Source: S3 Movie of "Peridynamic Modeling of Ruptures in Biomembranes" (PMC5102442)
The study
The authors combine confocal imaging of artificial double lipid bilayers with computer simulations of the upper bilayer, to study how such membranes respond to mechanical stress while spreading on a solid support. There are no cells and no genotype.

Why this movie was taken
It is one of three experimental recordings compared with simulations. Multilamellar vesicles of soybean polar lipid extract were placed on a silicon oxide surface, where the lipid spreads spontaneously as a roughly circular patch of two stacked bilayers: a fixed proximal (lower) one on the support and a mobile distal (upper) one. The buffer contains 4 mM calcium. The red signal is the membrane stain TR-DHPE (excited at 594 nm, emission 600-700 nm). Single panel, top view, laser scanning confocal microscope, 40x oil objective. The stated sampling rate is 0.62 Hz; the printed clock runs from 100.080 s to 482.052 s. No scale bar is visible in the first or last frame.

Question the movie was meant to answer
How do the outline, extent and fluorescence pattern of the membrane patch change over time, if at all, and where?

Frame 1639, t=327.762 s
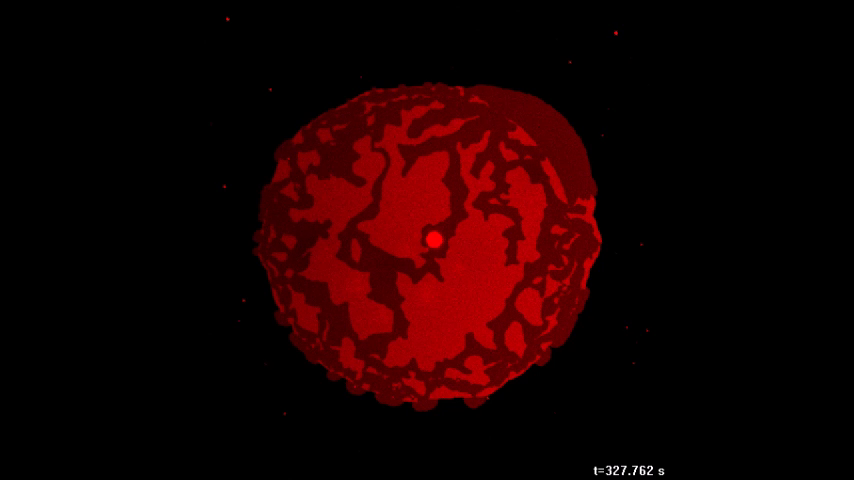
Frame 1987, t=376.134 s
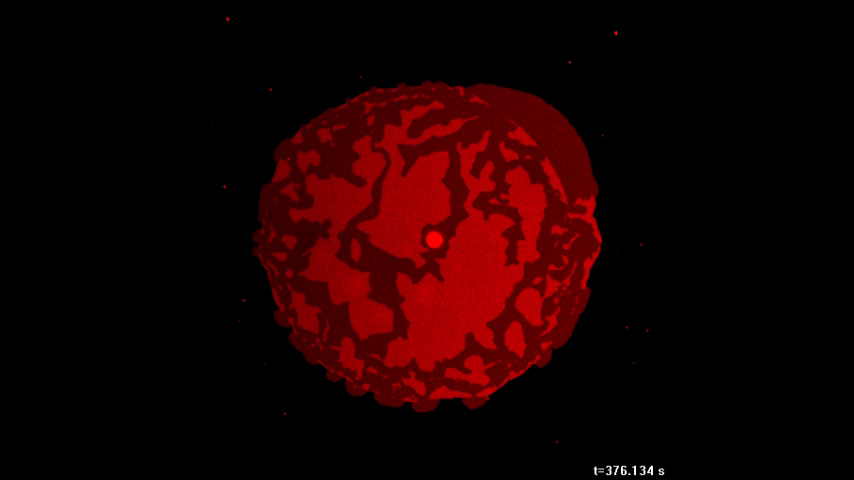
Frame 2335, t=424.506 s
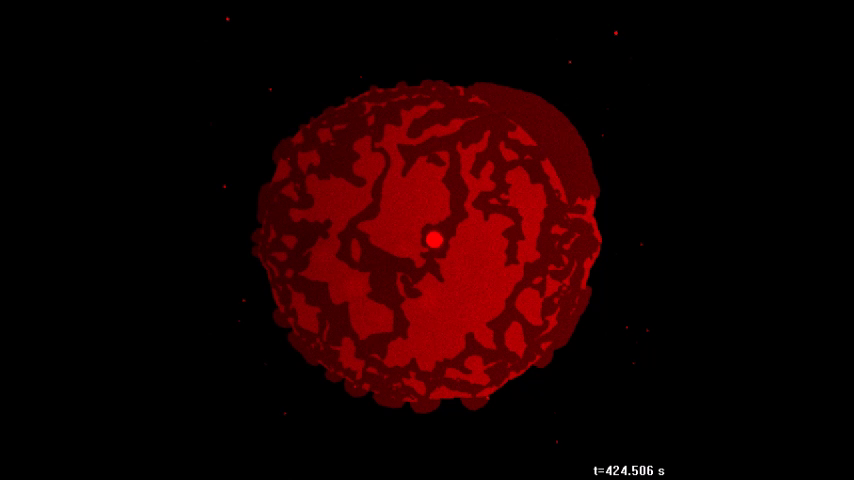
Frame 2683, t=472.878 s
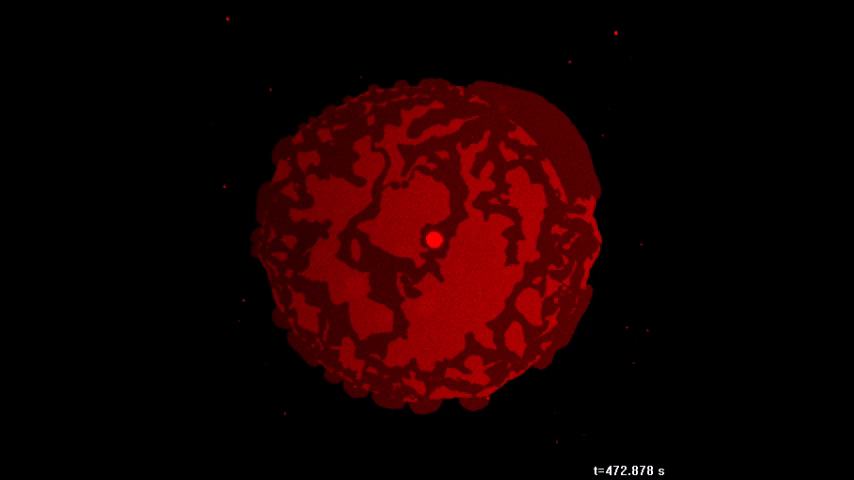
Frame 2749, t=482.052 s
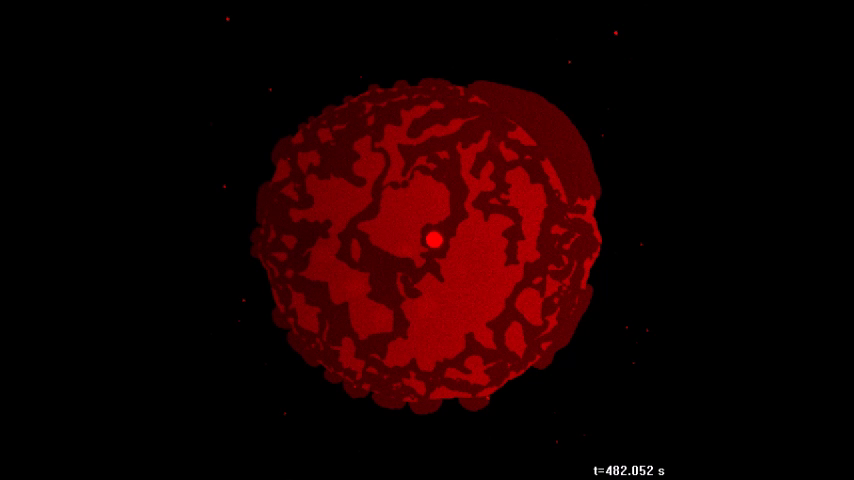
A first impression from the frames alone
Thin strands of old pore edge survive while the sheet just behind them tears. Seen: the pore below the vesicle leaves a hooked strand along the older edge, and the tear of the upper sheet leaves a winding strand and island where the old margin stood. Established: a free edge is costly and should shrink; a thin ribbon with two edges should collapse. Inference: exposed edges become more strongly held with time, perhaps through calcium bridges collecting there or fusion of the distal edge to the proximal bilayer. The membrane would then fail behind its own reinforced margin.

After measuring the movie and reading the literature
Torn membrane leaves micron-wide strips that stay put
In one membrane patch, new tears minutes after the first rupture leave narrow strips beside older holes, but a strip beside a hole less than a second old lasted just as well, so the strips are no evidence that edges strengthen with age.

What cannot be settled comes first. This is one patch with two independent late central tears, so dependence on edge age cannot be counted, and nothing here identifies what pins the membrane.

The observation holds. Bright areas are two membranes thick; dark areas are where the upper one has torn. Minutes after the main rupture, a tear opens below the vesicle between frames 2141 and 2146 and leaves a hooked strip along the older hole. The upper sheet tears in steps at 2251, 2376 and 2386-2391, leaving a winding strip and island. So 2 of 2 late central tears leave strips, although 1 of 3 measured upper-sheet steps removes its old margin. The strips then hardly change: 112 to 107 px and 467 to 450 px. They are roughly 1.5-3 microns wide (scale by eye).

The interpretation, that edges strengthen with age, is not supported. Edges present at frame 146 show a median displacement of zero through frame 2600. In one clear case a strip was cut off beside an edge at most 0.83 s old, and it survives to frame 2741. All 4 late steps touch an existing edge in the first scan showing them, whereas the same shapes dropped at random do so in 17-33% of placements. Two of these steps extend an earlier one, and scans are too slow to prove that a tear began at the edge. Strip length is ordinary for shapes that touch an edge (P = 0.53, 0.30, 0.12).

Some measurements lean the other way. Sheet beside the old edge survived better than sheet several pixels inside in both late tears and at the rim, but not in early tears. Against random placement this is not significant in three steps (P = 0.13, 0.24, 0.08) and reverses in the fourth (P = 0.997). Stress relief beside an edge could produce such a lean, but was not measured.

The simplest account, inferred, is general pinning from the moment of tearing, with slow spreading reloading the sheet. The source paper already reads threads left in the floral rupture as calcium pinning. Such threads in S1 run along the tear direction and mostly fade, so neither other movie repeats the effect. The paper's panels and outline for S3 end 17 s after onset and do not cover the late tears. The earlier rupture papers it cites were not available to read. What remains new is a small description of late tearing in one patch.

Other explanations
1. Stress relief beside an edge (about 15%; could act with pinning). A free margin has relaxed, so tension peaks a few microns inside. For: the survival gradients in A, B1 and the rim. Against: gradients are not beyond random placement (P 0.08-0.24) and reverse in B2. No stress measured; untested.
2. Age-dependent strengthening by calcium or edge fusion (first reader; about 5%). For: the gradient occurs in late and not early tears, though tear geometry differs. Against: persistence beside an edge <=0.83 s old; no edge retraction to be strengthened against; an old margin destroyed at 2376; late tears touch old edges more than random placement, which meets the finding's own refuting condition in part. The deciding tests (edge-age counts over many patches, chelator, bleaching) cannot be run here.
3. Uneven pinning fixed before rupture, by chance (about 4%). Cannot be told apart without a map of pinning sites.
4. Imaging artefact, focus, drift or bleaching (about 1%). Against: sharp lasting steps, gradual dimming only.

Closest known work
PMC5102442 (opened; the source and the only paper opened): same patch, remnant threads attributed to pinning, continued spreading. Left as new: the timing and placement of late step-wise tears in S3, and persistence of strips beside edges of very different age. 
Seen only as search openings, not opened: PMC8219408 (peptide-induced fractal rupture of an upper leaflet), PMC5529180 (ions locally order stressed supported bilayers), PMC4584287 (patterned stacked bilayers). 
The earlier rupture papers cited as refs 1 and 2 did not come up in the searches and were not read; they may already show such remnants.

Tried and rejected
Loss map from frame 400: 15 regions, many along boundaries or in the dim left sector and possibly threshold effects; only tears checked by eye were used. Thin-ribbon detection at frame 146: about half of the hits lie in a dim noisy patch; dropped. Lens-area tracking: the segment merged with neighbouring sheet (204 px once, otherwise 815-895); images used instead. Survival against distance, early versus late: differs in geometry, so not an age test; rerun with random placement. Edge-age statistics: too few events.

